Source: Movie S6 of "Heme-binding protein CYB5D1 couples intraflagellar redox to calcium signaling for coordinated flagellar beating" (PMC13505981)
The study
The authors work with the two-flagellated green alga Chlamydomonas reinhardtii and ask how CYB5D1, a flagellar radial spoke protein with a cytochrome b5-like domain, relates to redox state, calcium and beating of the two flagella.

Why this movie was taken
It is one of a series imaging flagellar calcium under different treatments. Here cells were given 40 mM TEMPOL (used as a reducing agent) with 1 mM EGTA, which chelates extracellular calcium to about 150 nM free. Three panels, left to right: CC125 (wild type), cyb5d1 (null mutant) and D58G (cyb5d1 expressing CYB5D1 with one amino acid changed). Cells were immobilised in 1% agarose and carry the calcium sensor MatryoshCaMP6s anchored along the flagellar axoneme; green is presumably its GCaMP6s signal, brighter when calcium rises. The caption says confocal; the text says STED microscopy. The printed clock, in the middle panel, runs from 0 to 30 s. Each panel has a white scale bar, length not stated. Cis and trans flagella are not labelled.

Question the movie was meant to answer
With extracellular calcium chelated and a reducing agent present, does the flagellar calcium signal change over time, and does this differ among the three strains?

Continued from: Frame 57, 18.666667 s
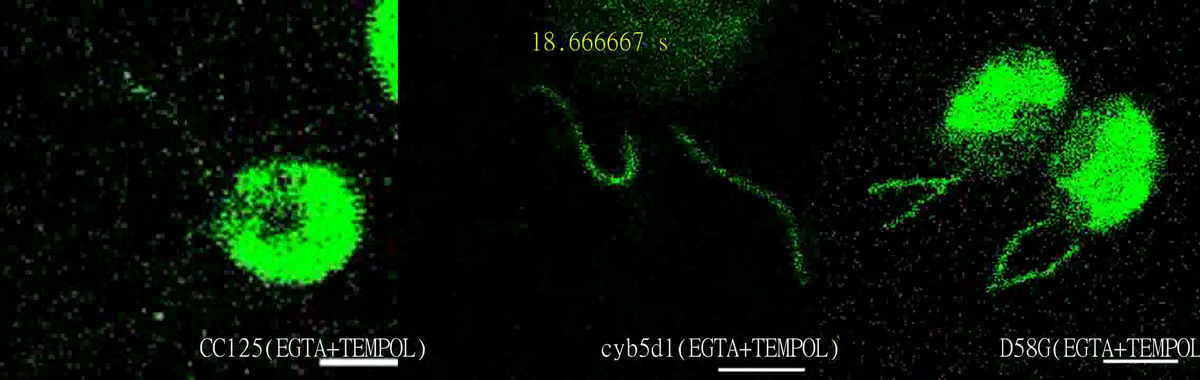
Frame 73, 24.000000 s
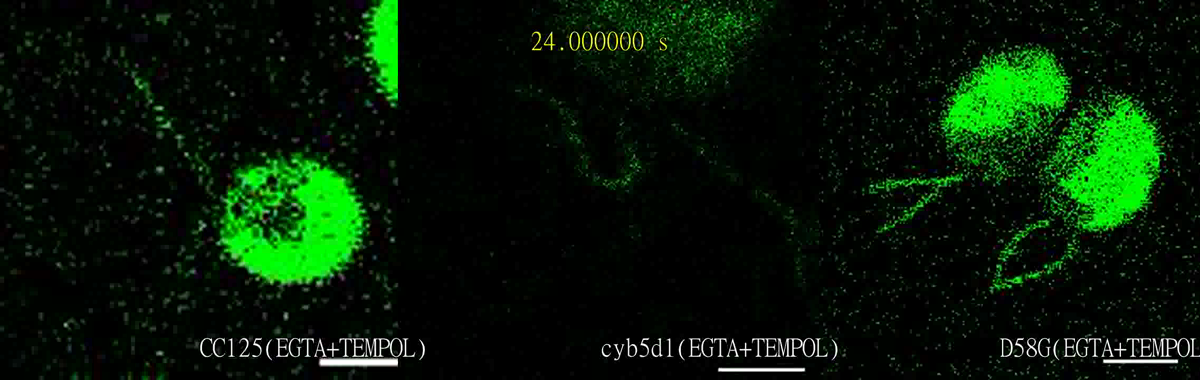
The cyb5d1 cell keeps producing apparent calcium rises in its curved flagellum, now without a matching flare in the partner. The flagellum is faint at 19.7 s, strong along most of its length at 20.3 s, faint again at 21.3 s, bright within one frame at 22.0 s, dim by 22.7 s, and bright once more at 23.0–23.3 s before fading by 24.0 s. These are three separate rises, two only a second apart, each halving in about 0.2–0.4 s. The reshaping begun near 17 s is complete by about 20 s, and the flagellum then keeps its flatter hook and deeper bend. Since it holds still through all three rises, calcium entry or release followed by clearance fits better than refocusing. The partner has faded by 19.7 s and stays faint, so the curved-first, partner-second order seen near 10 and 17 s is not obligatory. Any shared trigger may reach the partner only sometimes.

The wild-type flagellum holds one slanting line from about 20 s, and D58G flagella look unchanged. However, even their noise speckle repeats exactly, so both recordings end there on a held frame; this stillness is not evidence of stopped beating or steady calcium.

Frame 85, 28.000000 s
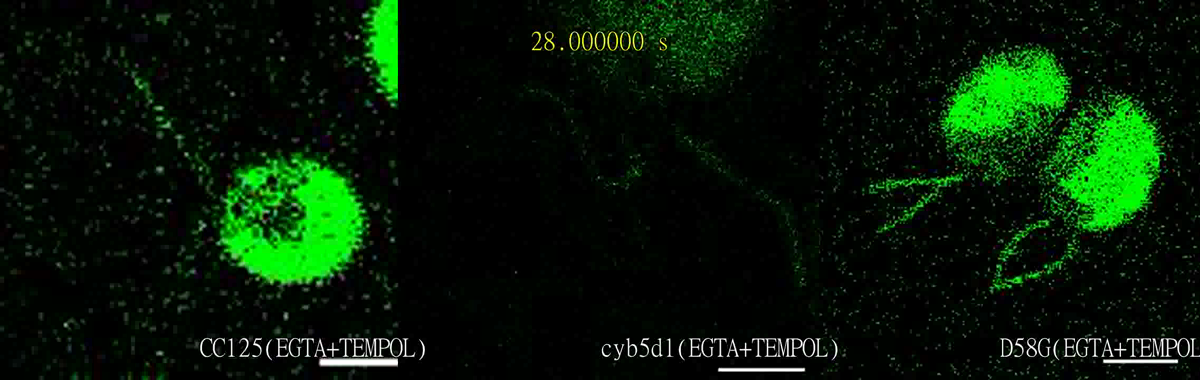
The cyb5d1 cell keeps producing apparent calcium rises in both flagella, this time with the partner first. The partner brightens strongly only near its cell-side end at 25.3 s, while its outer part stays faint. The signal is still confined there, and weaker, at 25.7 s, and fades in place over about another second. By 26.0 s the curved flagellum is bright along most of its length except the tip, fading by 27.3 s with its shape kept. The partner is then slightly clearer at both ends at 28.0 s. The curved-first order is therefore reversible, which weakens a fixed delay from one shared trigger and fits two flagella that can each start a rise, perhaps loosely coupled.

The partner's basal rise persists in one place over several frames, so it is not an accident of scanning. Like the middle-stretch rise near 3.7 s, it suggests that entry or release can stay local, since calcium buffering and pumping could stop it spreading. Local refocusing remains possible, although the flagellum does not move.

Wild-type and D58G recordings are frozen, so they add no evidence about beating or calcium.

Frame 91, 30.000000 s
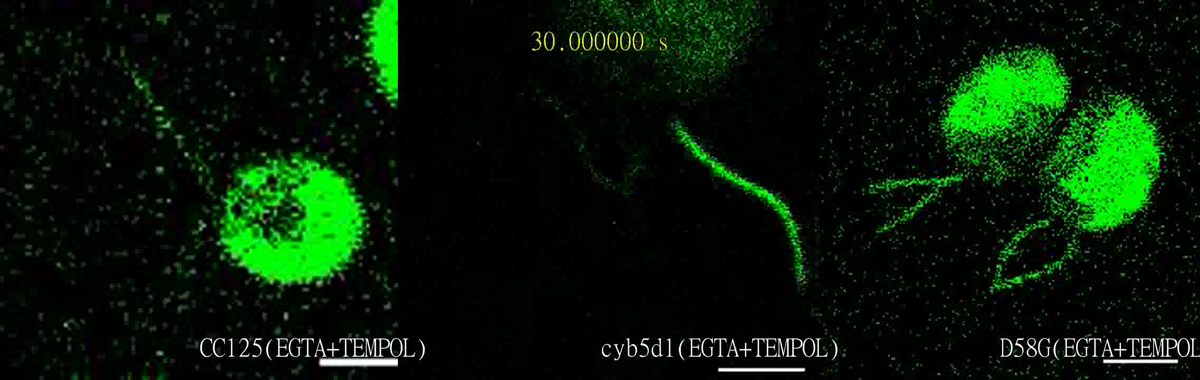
The cyb5d1 cell ends the movie with apparent calcium rises in each flagellum in turn. The curved flagellum brightens along its whole length within one frame at 28.3 s, then dims stepwise to near background by 30.0 s. A sudden rise with a slower decay is what rapid entry or release, followed by clearance, should look like through GCaMP6s, and random refocusing would not favour that asymmetry. The partner brightens faintly at its cell-side end and its tip from 29.0 s, with the middle unchanged, and then flares at 30.0 s from cell-side end to middle, less strongly toward the tip, with its shape kept and no matching gain in the cell body. Small local rises may have built up at both ends before the flare, though whether they triggered it is a guess. The lag of about 1.7 s behind the curved flagellum, against one frame near 10 and 17 s, suggests loose coupling or independent triggering.

Calcium signalling therefore probably persists without CYB5D1 despite EGTA and TEMPOL. The D58G flagella showed no comparable rises in the 20 s before their recording froze. The wild-type flagella showed no flash either in that time; one several-fold and a second long should probably have shown through their movement, but smaller changes were unreadable. So few cells cannot by themselves establish a strain difference.

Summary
Chlamydomonas rows with two flagella whose dyneins bend a 9+2 axoneme. Radial spokes, which include CYB5D1, help control those dyneins, and from other work calcium tunes waveform and cis–trans balance.

With external calcium chelated and TEMPOL present, the cyb5d1 cell showed repeated apparent calcium rises. Its curved flagellum brightened about fourteen times in 30 s (near 4.7, 6.7, 7.7, 9.7, 10.7, 13, 14.3, 17, 18.7, 20.3, 22, 23, 26 and 28.3 s). Its partner flared near 10, 17.5 and 30 s and brightened locally at 3.7 s (middle), 25.3 s (base) and 29.0 s (both ends). Most rises took a frame or two and halved in about 0.2–0.6 s, within what GCaMP6s can follow (PMC5138832). Rapid calcium entry or release, followed by pumping and buffering, would produce this. The flagella held still during most rises, but the curved one flattened its hook and deepened its cell-side bend between about 16 and 20 s.

The wild-type cell slowly shifted its flagella while its body stayed in place; no flash was seen, but small changes could not be read. D58G flagella stayed still, with steady signal. Both these recordings freeze from 20 s.

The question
The movie answers this in part. In the cyb5d1 cell the signal clearly changes: compare the faint partner at 6.3 s with its flares at 17.7 and 30.0 s. Neither CYB5D1 nor normal external calcium seems strictly required. D58G shows no comparable rises in 20 s, and wild type no visible flash. The companion movies strengthen this. The cyb5d1 cells flash untreated, in EGTA alone and in EGTA plus t-BOOH as well. Wild-type and D58G flagella flash in TEMPOL with calcium present, yet stay steady in EGTA alone and EGTA plus t-BOOH. So TEMPOL's effect on wild type and D58G probably needs external calcium, while flashing in the null mutant persists without it. Only one or two cells per strain are shown in each movie and gains differ, so this remains a pattern rather than an established strain difference.

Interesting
1. The two flagella of the cyb5d1 cell signal out of step, and their order reverses (17.0–17.7 s against 25.3–26.0 s). In other work, flagella of one wild-type cell also raise calcium independently of each other (PMC5111745). Loose coupling through voltage could explain the close pairs near 10 and 17 s. Confidence is moderate. Cross-correlate many cells with cis and trans identified by the eyespot, using MatryoshCaMP6s's calcium-insensitive orange reference to exclude focus.

2. Some rises stay local for two frames or more (partner middle at 3.7 s, hook at 4.0–4.3 s, cell-side bend at 14.3 s, partner base at 25.3 s), while others fill a flagellum within about a frame. Distributed channels or release sites that sometimes recruit one another could give both. Confidence in the local events is fairly high, in the mechanism low. Use faster ratiometric imaging, channel mutants and stronger chelation.

3. Most rises bring no bending, yet the curved flagellum reshapes once, beginning just before or with the rise at 17.0 s, while its partner stays put. Calcium may be loosely coupled to motility in this axoneme, or the reshaping may be coincidence or slow release from the agarose. Confidence is low. Track waveform and calcium together in many cells, with and without EGTA and TEMPOL, in null and rescued strains.

